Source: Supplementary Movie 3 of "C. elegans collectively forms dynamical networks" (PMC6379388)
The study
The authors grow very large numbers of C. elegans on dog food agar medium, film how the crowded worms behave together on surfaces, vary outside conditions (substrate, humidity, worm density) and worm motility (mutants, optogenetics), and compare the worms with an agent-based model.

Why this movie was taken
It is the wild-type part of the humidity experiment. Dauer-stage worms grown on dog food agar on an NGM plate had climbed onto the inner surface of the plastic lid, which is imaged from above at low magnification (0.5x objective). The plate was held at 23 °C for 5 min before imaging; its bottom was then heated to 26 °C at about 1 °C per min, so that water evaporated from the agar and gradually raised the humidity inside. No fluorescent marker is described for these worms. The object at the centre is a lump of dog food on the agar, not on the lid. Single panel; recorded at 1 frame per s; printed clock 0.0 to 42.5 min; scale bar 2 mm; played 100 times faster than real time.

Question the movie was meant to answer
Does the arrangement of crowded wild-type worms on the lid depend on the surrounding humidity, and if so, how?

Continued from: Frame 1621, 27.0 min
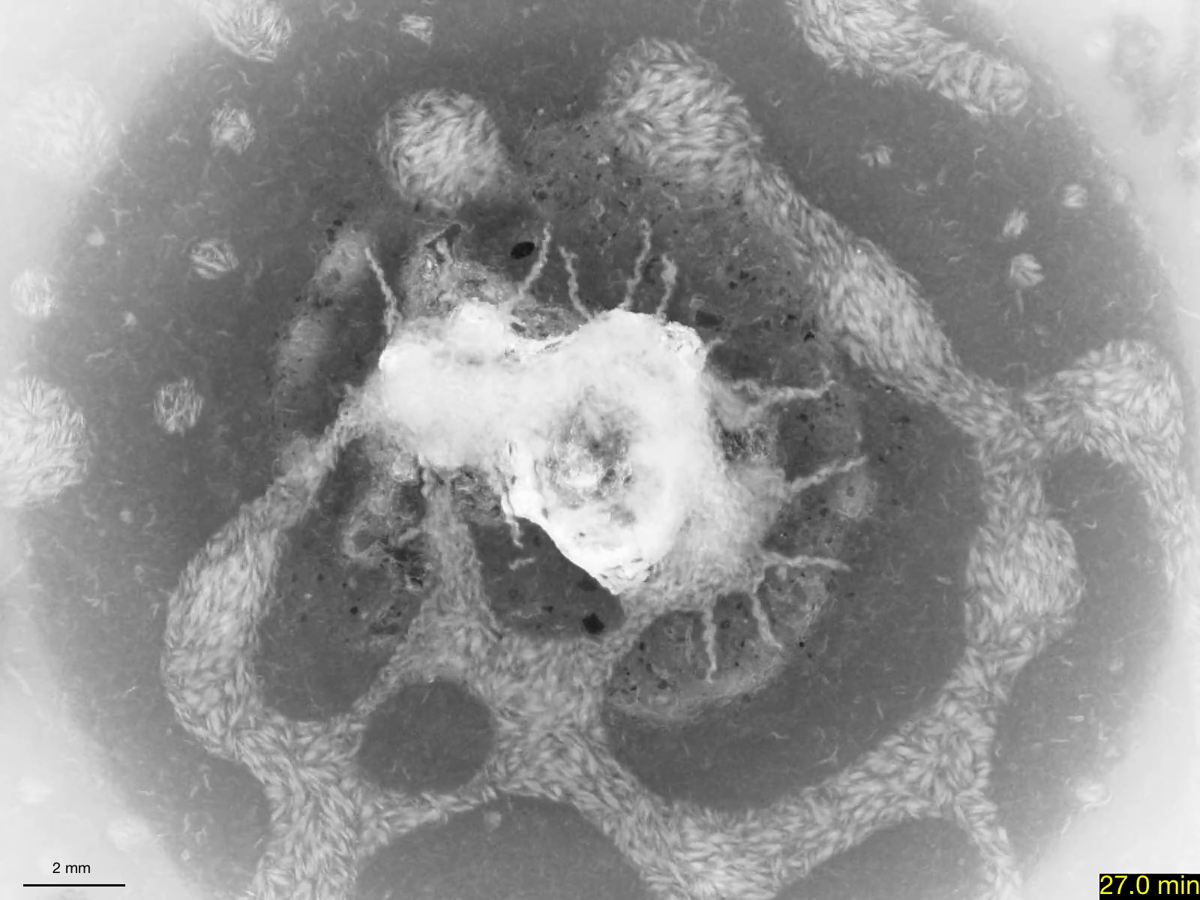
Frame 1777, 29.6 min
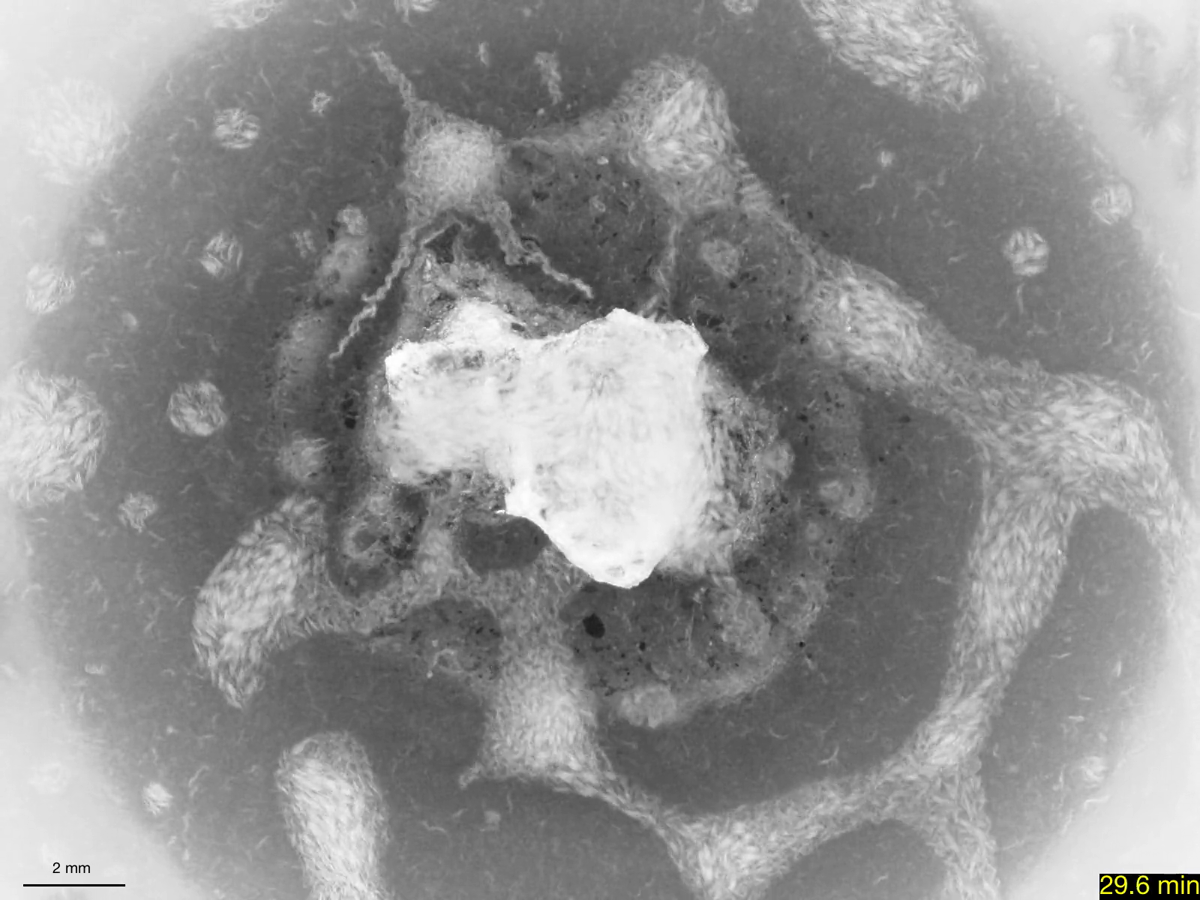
The dauers carry the outburst outward from the food as a wave, and repack behind it. By 27.4 min release has run about 5 mm down the attached left arm, roughly 0.2 mm per second, and twigs 2 mm long reach across gaps. A link from the food meets the upper right bundle, which turns fine-textured and sprouts by 28.1-28.3. Its branches approach the lone disc above the food, still compact at 28.7; by 29.2 they are joined and the disc bursts.

This sequence strengthens the case for contact, probably through roused worms stirring neighbours. Two small outlying clusters point the same way: one is joined by a thin branch from the left arm at 28.0, loosens by 28.2 and is round again by 28.4; another loosens further around 28.2-28.4 as a branch reaches the thin strand trailing beside it. Most clusters that no branch reaches stay compact.

Below left, worms close compartments by 27.8, then lose most of those walls by 29.6, leaving detached blunt aggregates. Coarse, aligned texture returns there, suggesting that worms quieten and straighten side by side. Humidity may therefore favour compact packing, while activity waves periodically undo it.

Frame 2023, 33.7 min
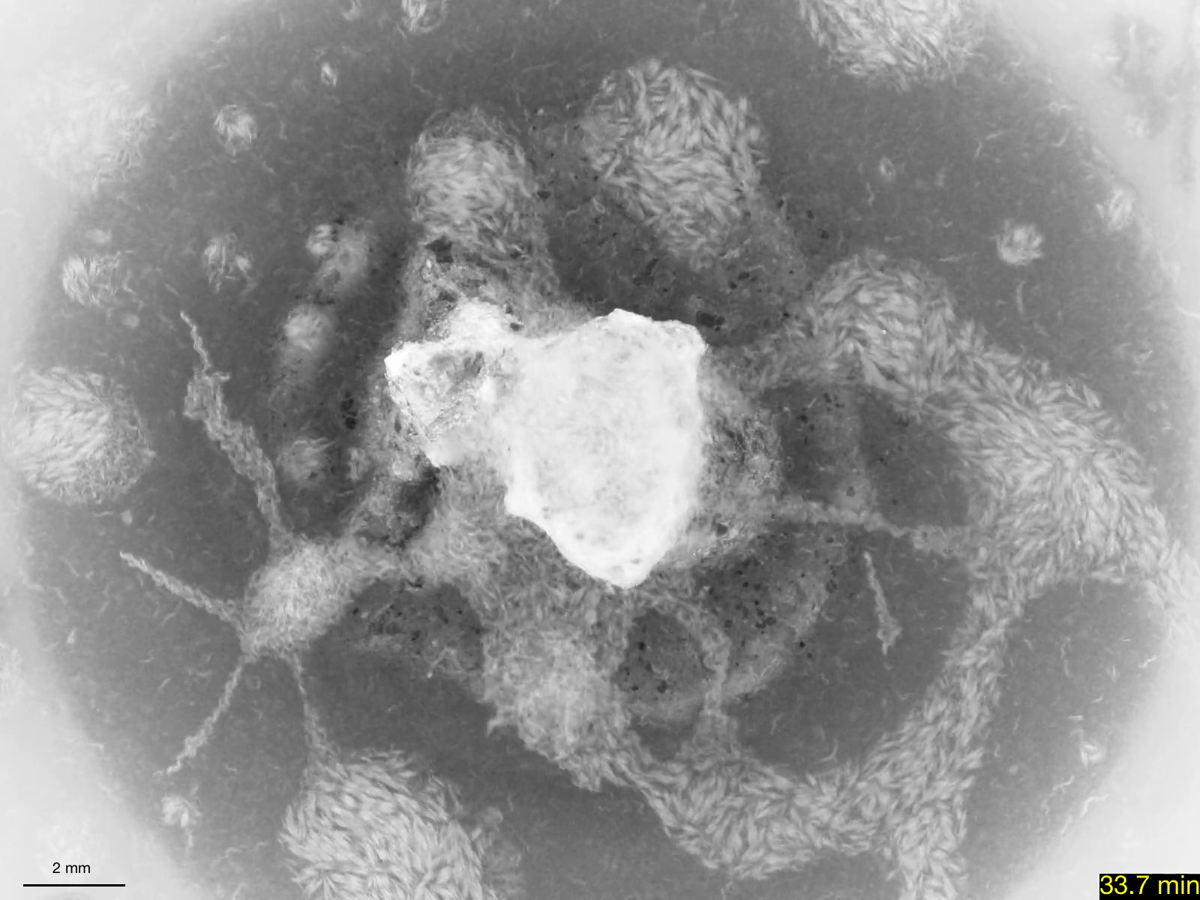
The dauers complete another full cycle: they pack, stay quiet, then burst out again from around the food. By 30.2 min the disc above the food has lost its links to neighbouring masses, and by 30.7 its last long twigs are gone; the thread below the food thins and parts by 31.7, though its ends touch again soon after. Otherwise little changes until 32.4. At about 32.5 the mass over the food turns fine-textured, and by 33.0 twigs ring much of it and the lower-left arm has followed. By 33.7 that arm has sent out four branches, 2 to nearly 5 mm long, at about crawling speed. The last two outbursts thus began at the food about 6 min apart, suggesting a recurring local trigger, such as oxygen falling in the crowd.

The lens-shaped units in quiet masses are roughly 0.5 mm long and 0.15 mm wide, too broad for single dauers, so they are probably packets of several worms held side by side by water; their loss marks renewed undulation.

Branches have touched the lower-left and right masses, which remain largely coarse, so contact does not release worms instantly.

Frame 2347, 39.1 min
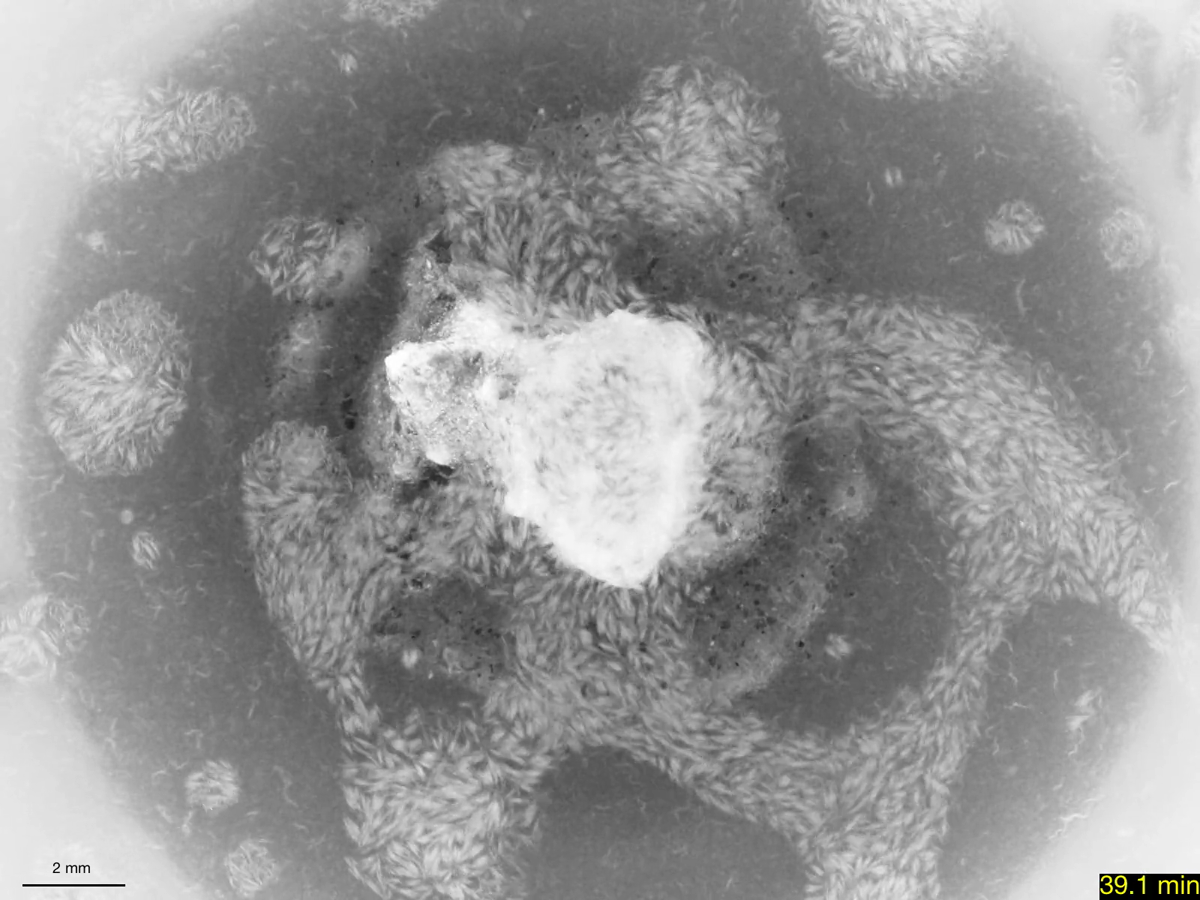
The dauers repack after the outburst, but now into broad, connected masses rather than isolated lumps. By 34.6 min two of the lower-left arm's free branches and the thin link to the right mass are gone. The branch touching the lower-left mass persists and thickens, enclosing a compartment that narrows from about 3.5 to under 3 mm. Aligned packets return to the arm and around the food by 35.5, suggesting that worms quieten side by side, and the small ring below the food fills in.

Coalescence is clearest at the far left: a small cluster nears the round aggregate by 36.4, forms one elongated body with it by 37.3, and that body is round again by 39.1. Such drop-like rounding supports capillary cohesion, though crawling worms must do the rearranging.

Activity still flares locally. The disc above the food turns fine-textured at about 35.2 min without sprouting, then spreads into the food mass. The lower-left mass turns fine-textured abruptly at about 36.8 and puts out short projections by 36.9, then recovers by 38.2 without rousing most of its connected neighbours. No food-centred outburst appears by 39.1, so the 6 min rhythm I suggested is not reliable; thicker films may now contain activity.

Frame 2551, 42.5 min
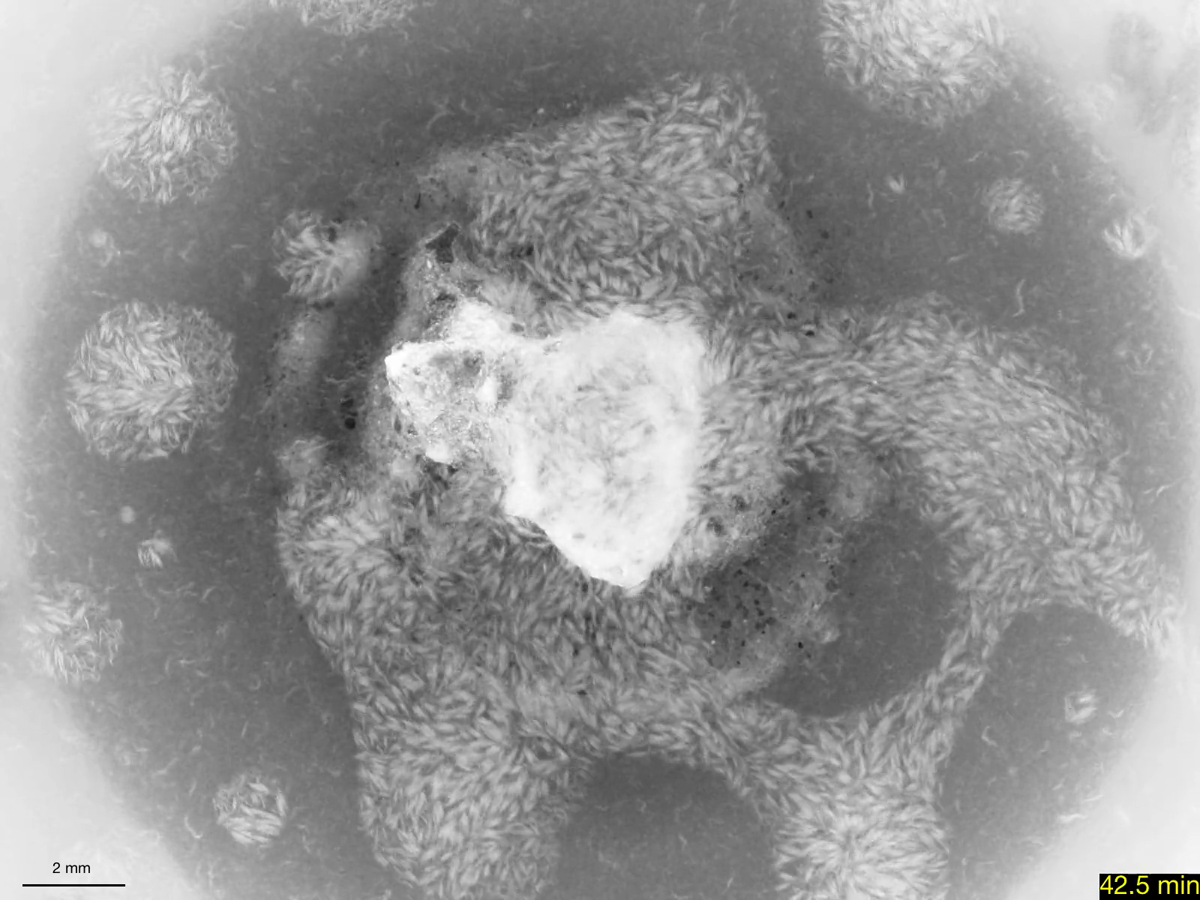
The dauers continue coalescing into broad masses. The compartment between the left arm and the mass below the food, nearly 3 mm wide at 39.1 min, fills first along its lower edge, is about 2 mm wide by 40.8-41.3, and closes by 42.5. Worms entering it look finer-textured and less aligned than the quiet packets around them, so crawling probably supplies the movement while wet contacts keep newcomers from leaving. Activity here ends in fusion rather than branching.

The same drop-like smoothing occurs elsewhere: two lower-left clusters join as an elongated body at 40.2 and are round by 40.8, the elongated upper-left aggregate rounds up, and the notch in the mass above the food fills. The larger right compartment stays open.

No outburst has recurred since 33.7. Overall, the dauers have gone from a fine network to compact aggregates, supporting humidity-dependent arrangement through capillary adhesion, but humidity was not displayed and warming accompanied it, so this movie alone cannot separate them.

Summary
Dauer larvae on the lid behave like active, sticky filaments. Surface tension in shared water films probably holds touching worms side by side, while undulation lets them slide, leave and rejoin. At 0 min they form a fine network with compartments typically 0.8-1 mm across, rebuilt within tens of seconds. By 9.7 min walls have been lost faster than new ones form, the typical compartment is about 1.5 mm with the largest above 2 mm, strands stay in place longer, and worms from failed walls have probably moved into thicker bundles. By 15.1 min this coarsening breaks connectivity, leaving blunt arms 0.8-1 mm wide, and by 17 min compact aggregates.

Packing is reversible. From about 17.7 min aggregates burst into kinked twigs that rebuild a network, then repack. Further outbursts start around the food near 26.6-26.8 and 32.5-32.7 min. After 33.7 min activity mostly ends in fusion, and by 42.5 min broad masses and round clusters remain, with a few openings.

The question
Partly. The dauers' arrangement changed strongly during the treatment meant to raise humidity: a fine network (0 min) coarsened (9.7), fragmented into thick arms (15.1) and ended as broad aggregates (42.5). This supports the idea that moister air favours larger compartments and then aggregation, probably through longer-lasting capillary contacts. Coarsening continued after the nominal 3 min ramp, which fits slowly accumulating moisture. In the companion movie of mec-4 mutants the mesh coarsens into thick bundles over a similar time, so this step probably does not need the normal touch response.

The movie does not isolate humidity. No humidity reading is shown, temperature rose too, and there is no constant-humidity control or return to dry air. The outbursts (27.0) also show that arrangement is not set by humidity alone.

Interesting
Compact masses repeatedly burst from around the food. At about 26.6-26.8 min worms some 7 mm apart were released within roughly 10 s, faster than crawling could carry a signal, so a shared cue is likely. Falling oxygen or rising carbon dioxide could rouse worms; in feeding swarms very low oxygen speeds worms up and covering a swarm makes it fall apart [PMC7202895]. In the companion optogenetic movie, activating worms is itself enough to make bundles branch and collapse into a new network, so drying need not be involved. The repetition is clear, but the cause here is a guess and the interval irregular. Clamping gases at fixed humidity and temperature, or using gas-sensing mutants, would test it.

Away from the food, release spreads along connected bundles at roughly 0.15-0.4 mm per second, near or somewhat above crawling speed, and often reaches isolated masses and small clusters once branches touch them. Roused neighbours or water redistribution could carry it. Contact dependence is moderately supported, though some touched masses stayed compact for a minute or more. The mec-4 mutants show no comparable outbursts in their movie, which hints that touch may help rouse neighbours, but it is a single plate. Cutting bundles, or rousing one end optogenetically, would test it.

Quiet masses show aligned lens-shaped units about 0.5 by 0.15 mm, too broad for one dauer, which give way to fine texture during outbursts. Worms may quieten into water-bound packets that let clusters fuse and round like drops. The texture change is clear, but packet composition is uncertain. High-magnification imaging of sparsely labelled worms would resolve it.

